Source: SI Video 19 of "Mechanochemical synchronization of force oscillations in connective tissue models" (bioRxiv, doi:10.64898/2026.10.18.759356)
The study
The authors embed multicellular spheroids of fibroblasts in 3D collagen gels, measure the forces the cells exert on the surrounding matrix over time, and test which mechanical and chemical signals influence them.

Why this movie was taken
It images intracellular calcium and the spheroid with its matrix at the same time. The spheroid is made of primary human breast cancer-associated fibroblasts and sits in a collagen type I gel (1.2 mg/ml according to the matching figure); no drug treatment is mentioned. Both panels show the spheroid's equatorial plane. Left (reddish brown): confocal reflection, showing the spheroid and the surrounding collagen matrix. Right (grey): confocal fluorescence of the calcium indicator Fluo-8 AM (4 µM), brighter when intracellular calcium is higher. The printed clock runs from 0.0 to 109.3 min; about half the frames are repeats, so distinct images are roughly 17 s apart (estimated from the frame count). The time since embedding and the number of cells are not stated for this movie. Scale bar 100 µm.

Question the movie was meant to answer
Does intracellular calcium change in the spheroid's cells over time, where and when, and how does this relate to any movement of the spheroid and matrix?

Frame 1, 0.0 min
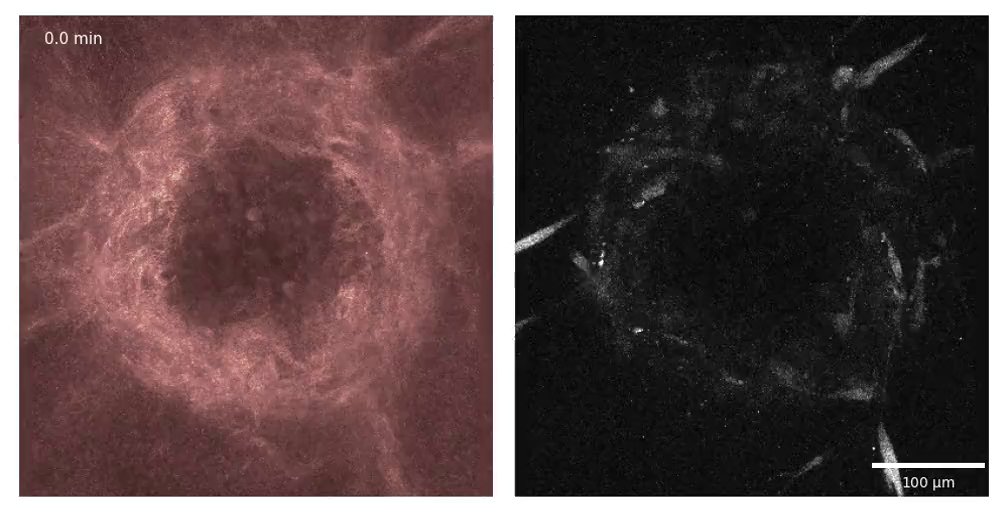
Cancer-associated fibroblasts pull on collagen through actomyosin linked to the fibres by integrins, and a spheroid of them loads its gel inward from all sides. In other fibroblasts, a rise in cytosolic calcium, released from the ER or entering through channels (some of them mechanosensitive), activates myosin light-chain kinase through calmodulin and can strengthen contraction; matrix tension can in turn trigger calcium entry. The movie tests whether calcium changes here, in which cells, and whether the spheroid and matrix move with it.

The spheroid has already remodelled its surroundings. A strongly reflecting, fibrous shell, probably compacted collagen interwoven with cells, encloses a weakly reflecting core about 170 µm wide, and strands radiate from it into the gel as expected for fibres aligned by tension. Some fibroblasts have apparently invaded: spindle-shaped cells lie roughly radially in the gel, while many in the shell lie along its circumference.

Fluo-8 is brightest in a few of these outlying cells and patchy in the shell, with no spheroid-wide calcium elevation evident. The nearly dark core need not mean low calcium, since dye and light may penetrate it poorly. Fluo-8 brightness also depends on loading, so changes within each cell will be more informative than these starting differences.

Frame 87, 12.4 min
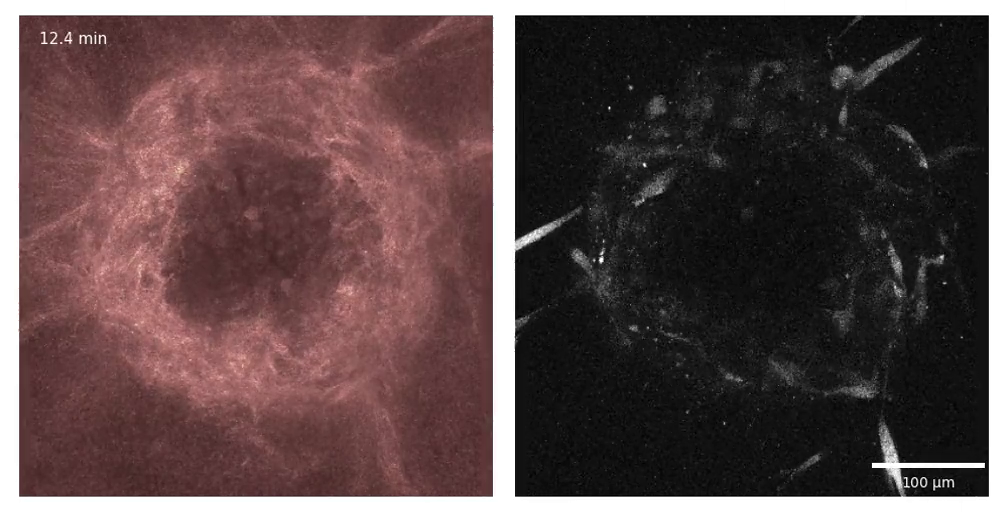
The spheroid keeps drawing its gel inward, but very slowly and without any calcium burst. Once a shared shift of the whole sample (about 1.7 µm toward the upper side, fading over the interval) is set aside, collagen outside the shell converges by only about 0.4 µm in 12 min and the shell by about 0.6 µm, mostly after 6 min. Convergence from all sides fits actomyosin traction on integrin-bound fibres; the larger apparent moves of some outlying cells are mostly the shared shift, plus their own extension or migration. The core narrows slightly, from about 167 to 162 µm, so the spheroid itself compacts a little.

Fluo-8 rises modestly in several shell cells, mainly along the upper and right sides, while the brightest outlying cells change little. The rise is gradual and patchy, so slightly higher resting calcium, continued dye loading or cells shifting into the focal plane could each explain it. Inward movement therefore proceeds here at near-resting calcium.

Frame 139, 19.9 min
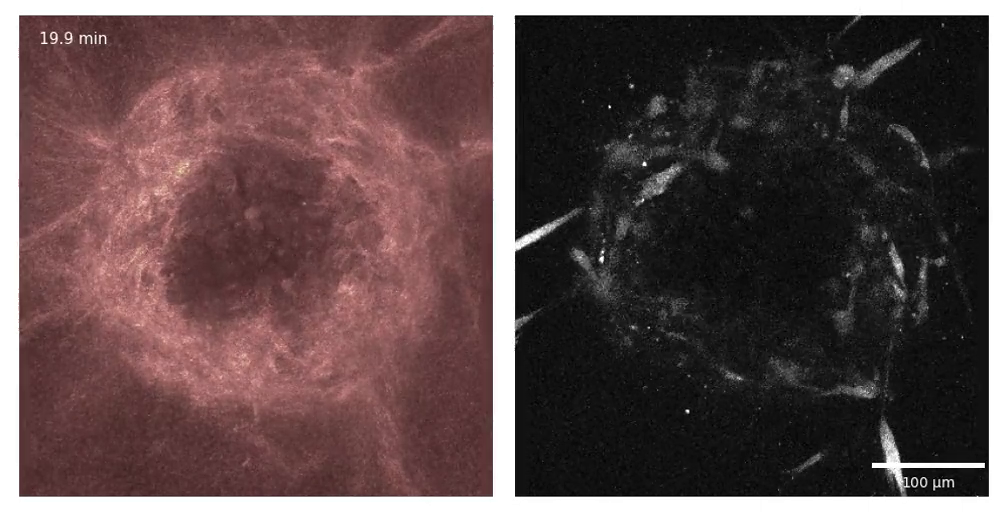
A group of shell fibroblasts raises cytosolic calcium almost together, the first multi-cell calcium burst in the movie. Fluo-8 climbs only slowly until about 19.3 min. At 19.6 min it jumps in cells of the upper-left and top shell; by 19.9 min the upper-left inner spindle cell and its neighbours are brighter still, and cells on the left flank, lower-left inner shell and right inner flank have joined. The cells keep their shapes and the outlying cells brighten little, so this fits calcium release or entry, not dye loading or a focal shift. The order, first the top and upper left and then both flanks, suggests a signal passing between cells, perhaps by gap junctions, released ATP or shared tension; near-simultaneous independent firing is less likely.

The matrix reverses at about the same time. Slow inward pull continues to about 17 min; then the gel on the right and upper right starts to creep outward, and by 19.9 min collagen around the spheroid has moved outward by about 0.4 µm. No extra inward pull is resolved with the burst. The spheroid is beginning to let go of its gel as its calcium rises, though which comes first is not clear from these small movements.

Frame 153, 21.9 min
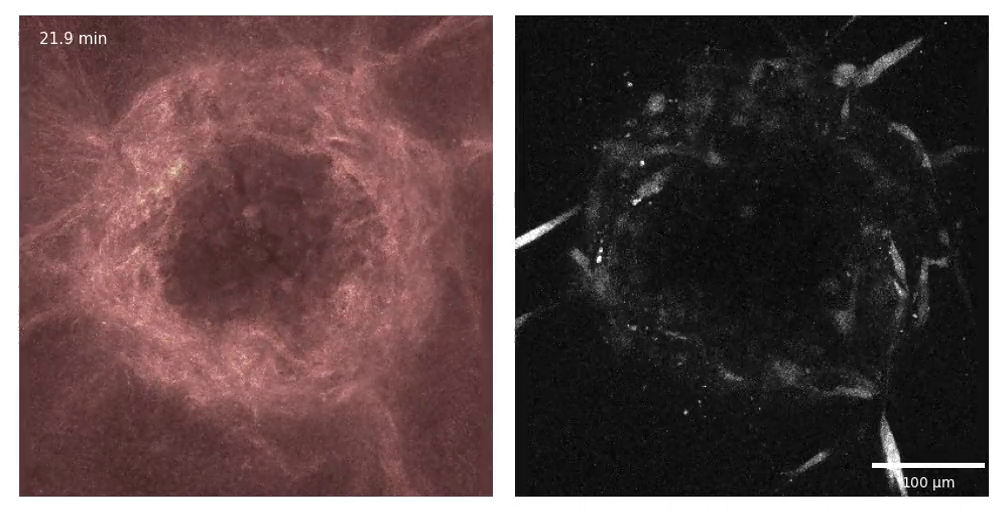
The calcium burst runs on around the shell and then ends, while the spheroid loosens its hold on the gel. At 20.2 min the upper-left cells are dimming as a cell on the lower-left flank and the right inner cell flare; by 20.8 min the spindle cell at the lower-right edge, a right-flank process and outlying cells at the upper right and lower left are bright; by 21.3 min the activity is over. Each cell stays high for about a minute or less, as expected when SERCA and plasma-membrane pumps clear a brief release. The orderly passage from the upper left down both flanks in about 1.2 min, at several micrometres per second along the left side, fits an intercellular wave. In other tissues waves carried by gap junctions travel at about 1 to 12 µm/s and ATP-driven ones at similar or higher speeds [PMC12153901], so speed alone does not identify the carrier.

Collagen on every side now moves away from the spheroid, accelerating to about 1 µm/min and reaching nearly 2 µm on average by 21.9 min, most on the upper and left sides. The core widens from about 160 to 165 µm. Stretched gel recoiling as traction drops is the likeliest cause; active pushing is less likely. In cultured myofibroblasts calcium peaks are followed by small contractile events [PMC3653915], so this release is the opposite sign. Calcium can also trigger brief cortical actin disassembly, which spares stress fibres more [PMC5140269], a possible but untested link.

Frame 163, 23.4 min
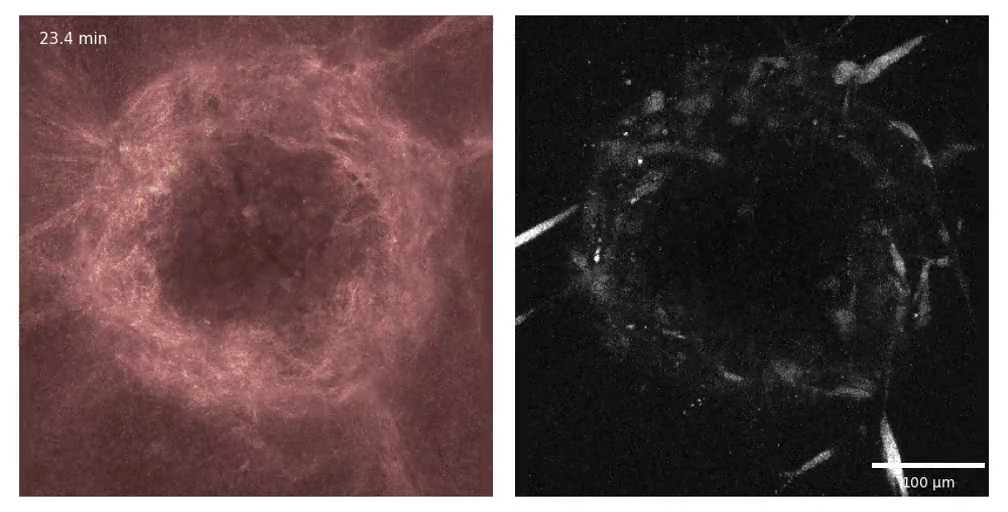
The spheroid goes on releasing its gel after the calcium burst has ended. Collagen around it moves outward by about another 1.3 µm in 1.5 min, near the fastest rate so far, and outlying cells at the upper right and the left-flank process are carried outward by roughly 2 µm with it. Movement away from the centre on opposite sides excludes sample drift and fits elastic recoil as cells lose traction. Calcium is already back near rest in most shell cells, so the mechanical response outlasts the signal by minutes, as would be expected if calcium triggers a slower change in actomyosin or adhesions, or if both follow a common cause.

The core widens from about 165 to 172 µm and different shell cells come into view: the upper-left spindle cell and several right-flank cells thin or dim, while a curved process along the upper-left rim stands out. The core edge recedes more than the gel moves, so the loosening spheroid probably also changes shape or shifts slightly through the focal plane. Fluo-8 losses in those cells therefore cannot be read simply as falling calcium.

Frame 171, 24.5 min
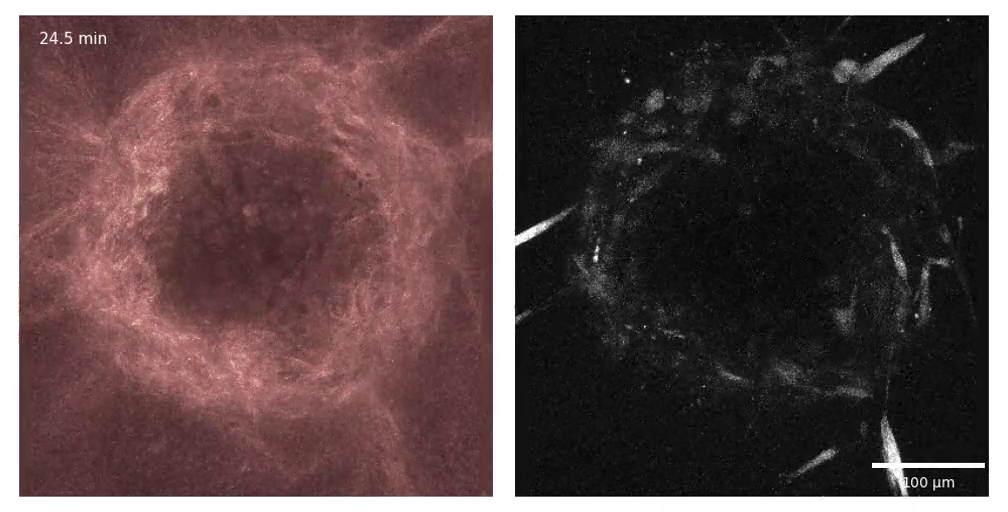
The spheroid keeps relaxing against its matrix, and no fibroblast shows a clear calcium transient. Collagen on all sides moves outward by about another 0.8 µm, and the upper-right outlying cells by 1 to 2 µm; the pace is just beginning to slow. Release at resting calcium continues the pattern of the previous interval and fits a mechanical state that outlasts its trigger.

The core widens from about 172 to 178 µm, and fibre texture around the inner shell changes step by step. The upper-left spindle cell thins and fades in Fluo-8, while rounded cell bodies along the upper shell and a curved cell on the upper-right flank become more distinct. Because reflection and Fluo-8 change together, a different slice of the loosening shell entering the focal plane explains these differences better than calcium handling. With the gel moving outward at the same time, the wider core is at least partly real relaxation, and the change of slice probably results from the spheroid altering shape or height as uneven tension drops.

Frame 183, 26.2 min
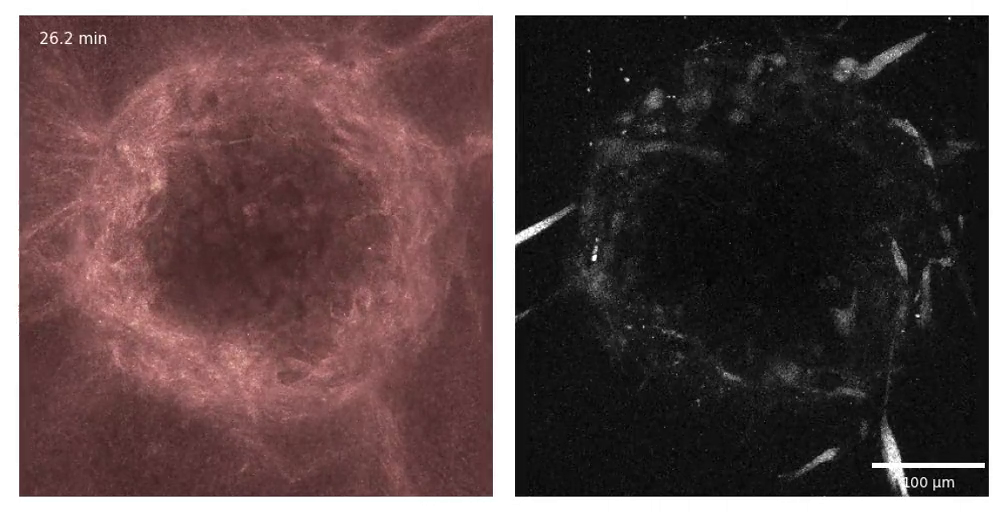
The release of the gel slows, and the fibroblasts fire no clear calcium transient. Collagen moves outward by only about another 0.7 µm in nearly 2 min, less than half the earlier rate, and the upper-right outlying cells by about 1 µm. Deceleration fits a gel whose stored tension has largely been given up, or cells that are regaining traction.

The core widens further, from about 178 to 186 µm, with its left and upper margins receding, and a straight fibre appears along the upper rim. The remnant of the upper-left spindle cell fades almost completely while the curved process above it persists, and the long cell on the right inner flank loses its upper end. The core edge has now receded several times farther than the gel has moved, so the section through the curved shell has changed too. Cells leaving the focal plane therefore explain the dimming better than calcium clearance, though a small fall in calcium cannot be excluded.

Rounded, cell-sized outlines in the core become easier to see, consistent with a packed cellular interior, yet Fluo-8 there stays near background, so its calcium remains unreadable.

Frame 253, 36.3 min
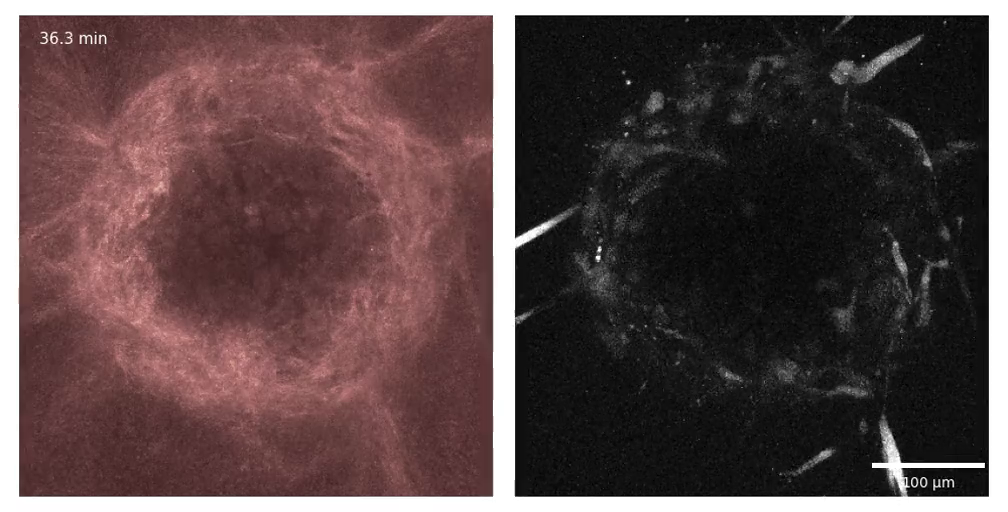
The spheroid finishes relaxing and begins to pull its gel back in. Outward movement stops at about 28 min, after a total of some 4 to 5 µm; from 29 min collagen on all sides creeps inward at roughly 0.25 µm/min and has recovered about half by 36.3 min. The upper-right outlying cell and the left-flank process return inward by about 3 µm. Fast release over about 8 min followed by slow recovery is a relaxation cycle: the cells lose traction quickly and rebuild it gradually, probably as actomyosin and adhesions reassemble and take up the slack. No calcium transient accompanies the rebuilding, so it proceeds at near-resting calcium.

The core follows the same course, peaking near 190 µm and narrowing to about 182 µm. By 36.3 min an elongated cell reappears in Fluo-8 on the upper-left inner shell, probably the spindle cell lost earlier, and the straight upper fibre fades. Because these features return as the gel is pulled in, the change of visible depth seems tied to the mechanical cycle, more than to an independent focus drift.

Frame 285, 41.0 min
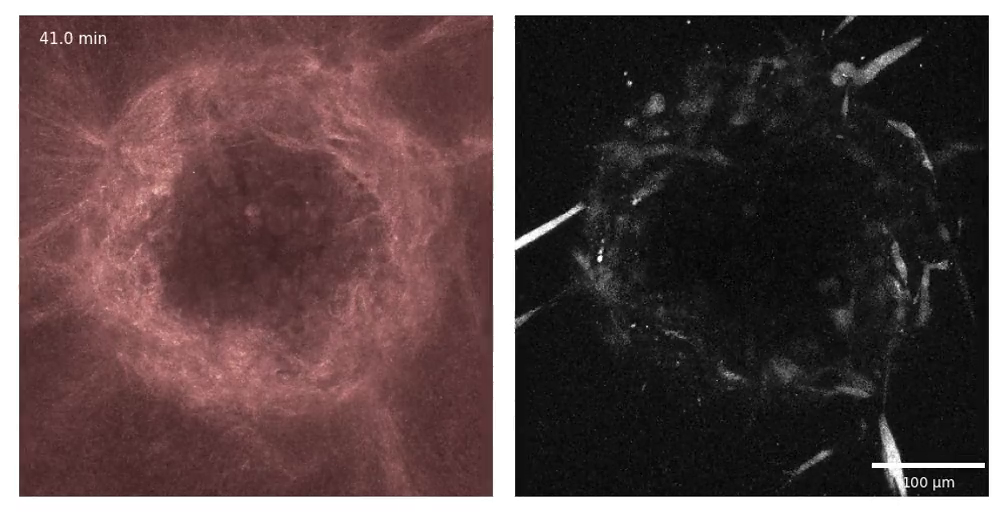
The fibroblasts keep rebuilding tension. Collagen around the spheroid moves inward by about 0.7 µm and the shell by about 1 µm in under 5 min, somewhat more slowly than before, as the earlier slack is taken up. The left-flank process and upper-right outlying cell are carried inward by about 1.5 µm. The core narrows from about 182 to 174 µm with it.

The left outlying cell brightens along its length between about 40.4 and 41.0 min while its position barely changes. This is probably a brief calcium elevation confined to one invading cell, and nothing in the shell follows it. Elsewhere Fluo-8 changes are slow and mixed: the upper-left inner spindle cell is visible as a short, compact segment, the right inner cell loses part of its upper end and a process sharpens beneath the upper-right outlying cell. Such gains and losses fit parts of cells crossing the focal plane as the spheroid tightens.

Traction therefore recovers without a multi-cell calcium signal.

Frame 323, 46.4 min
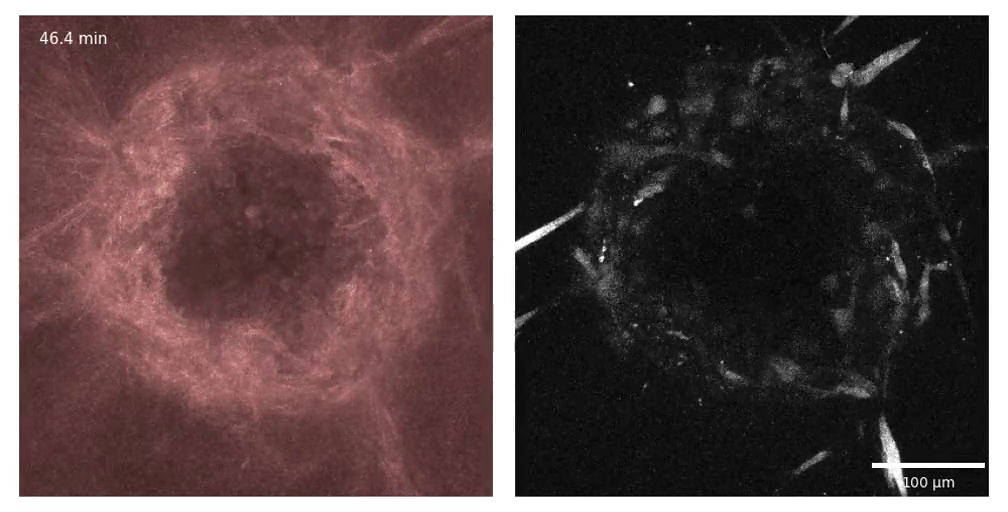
The spheroid goes on pulling its gel inward, more slowly: collagen around it converges by about 0.7 µm in 5 min, and the core narrows from about 174 to 166 µm, close to its width before the last release. Tension is therefore still rising or being taken up, even though single outlying cells move by barely a micrometre. No multi-cell calcium burst accompanies it.

One invading cell at the lower left fires alone: it brightens by about a fifth in a single sample at 44.7 min and is back by 45.0 min, too fast for focus drift, which suggests brief calcium release or entry. The upper-left inner spindle cell gains a small bright spot at its lower end, which builds by about 44.4 min and persists. A sustained local elevation, dye concentrated in an organelle, or another part of the cell entering the focal plane could each explain it.

Faint cell bodies also emerge in the upper-right shell and beside the right inner cell. They reappear as the core narrows, so the tightening spheroid bringing them back into the section is the likelier cause, though a modest calcium rise cannot be excluded.

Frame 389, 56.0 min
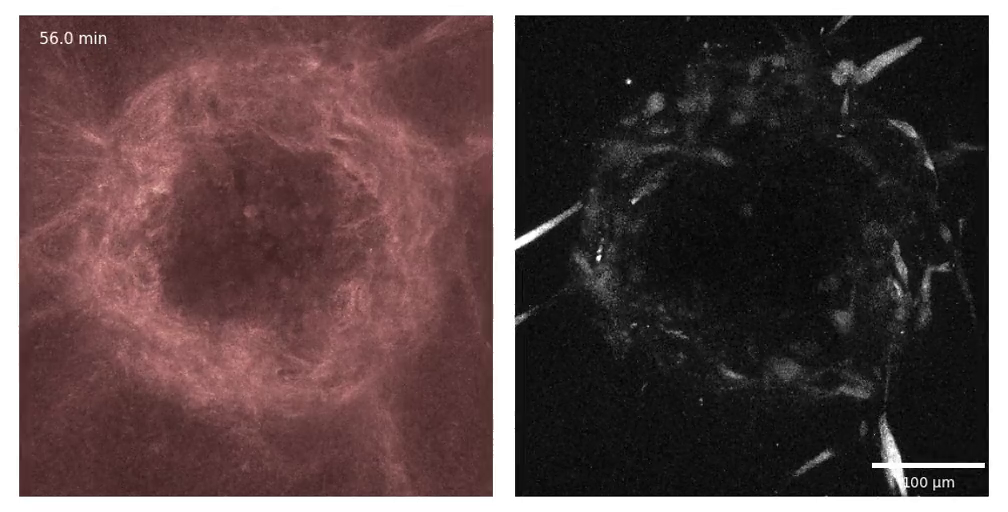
The shell fibroblasts fire a second multi-cell calcium burst, and the spheroid again lets go of its gel. Inward creep continues to 52.2 min, with only a solitary pulse in the lower-left outlying cell at 49.0 min. At 52.8 min Fluo-8 rises faintly across the top. By 53.1 min it is strong in the upper-left shell and the right inner cell, at 53.4 to 53.6 min on the left flank, lower right inner shell and an outlying cell at the upper right, and at 54.2 min in the lower-left flank cell, after which it is over. Several of the same cells took part in the burst near 20 min, in much the same order, which favours a repeatable wave between cells, here about 2 µm/s along the left side.

Collagen reverses within about half a minute of the calcium rise and then moves outward on all sides, reaching nearly 1 µm/min and about 2.5 µm by 56.0 min. The core widens from about 161 to 171 µm. Two bursts, each followed by outward recoil, make chance coincidence unlikely. Either calcium triggers the loss of traction, or both stem from a common cause such as peak tension; the onsets are too close to decide.

The upper-left spindle cell thins and loses its persistent bright spot as the spheroid loosens, so that spot was probably a feature at one depth.

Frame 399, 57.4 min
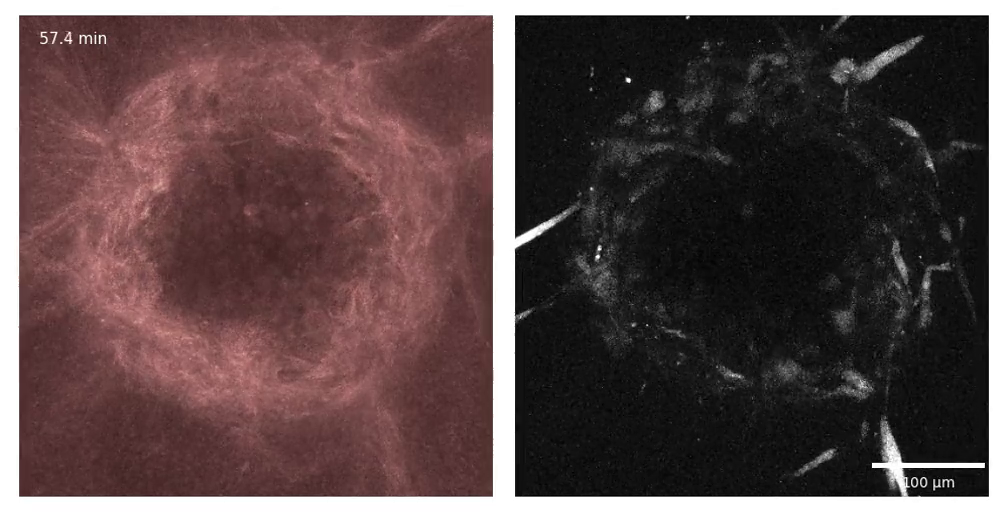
The spheroid continues to release its gel, and its shell cells have returned to low calcium. Collagen on all sides moves outward by about another 0.8 µm in under 1.5 min, and the upper-right outlying cells by 1 to 2 µm. The core widens from about 171 to 179 µm. As after the burst near 20 min, the recoil far outlasts the calcium signal.

The upper-left spindle cell thins and fades in Fluo-8 while the curved process above it persists, and a straight fibre sharpens along the upper rim. The same combination appeared around 24 to 26 min, during the first release, so the spheroid is passing through a similar relaxed shape. That repeatability argues against lasting collagen remodelling and ties the change of visible depth to the drop in tension.

One cell at the lower-right shell edge flares at 57.4 min, with no sign of it in the sample before. So abrupt a rise suggests a local calcium pulse, arriving after the burst and outside its sequence; only a prompt decline would settle it.

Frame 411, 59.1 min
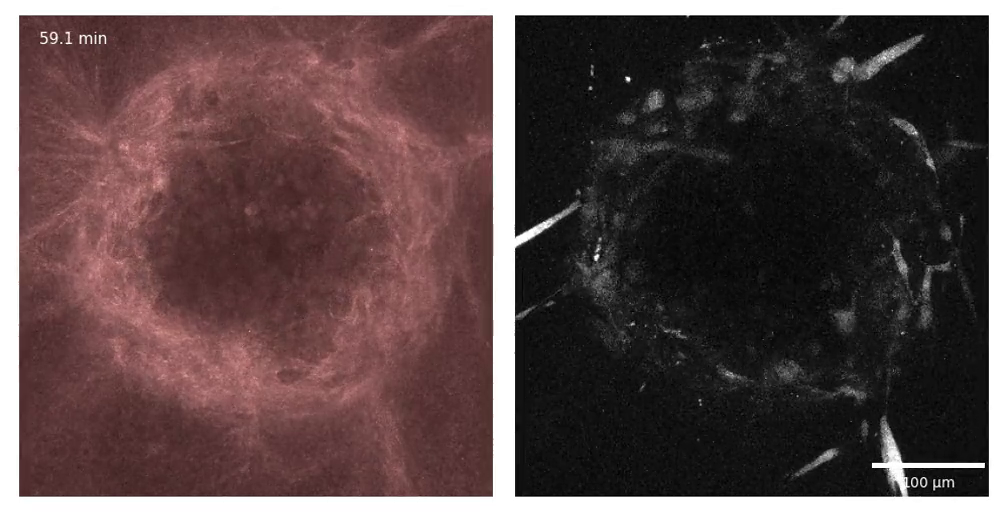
The release of the gel slows while the fibroblasts stay mostly calcium-quiet. Collagen moves outward by about another 0.7 µm, the upper-right outlying cells by a little less than 1 µm, and the core widens from about 179 to 187 µm. The slowing resembles the approach to the end of the first release.

The fibroblast at the lower-right shell edge probably fired a brief calcium pulse. Its Fluo-8 falls sharply between 57.4 and 57.7 min and stays low through 59.1 min, leaving a thin, dim outline, while the nearby shell and collagen barely change during that first drop. Its neighbours do not fire with it, so this is a local event, and the release of the gel neither speeds up nor reverses with it.

The core margin recedes along the top, rounded, cell-like outlines sharpen in the core, and the curved process on the upper-left inner rim gradually fades. These gradual, mixed gains and losses fit cells crossing the focal plane as the relaxing spheroid changes shape, better than calcium signalling.

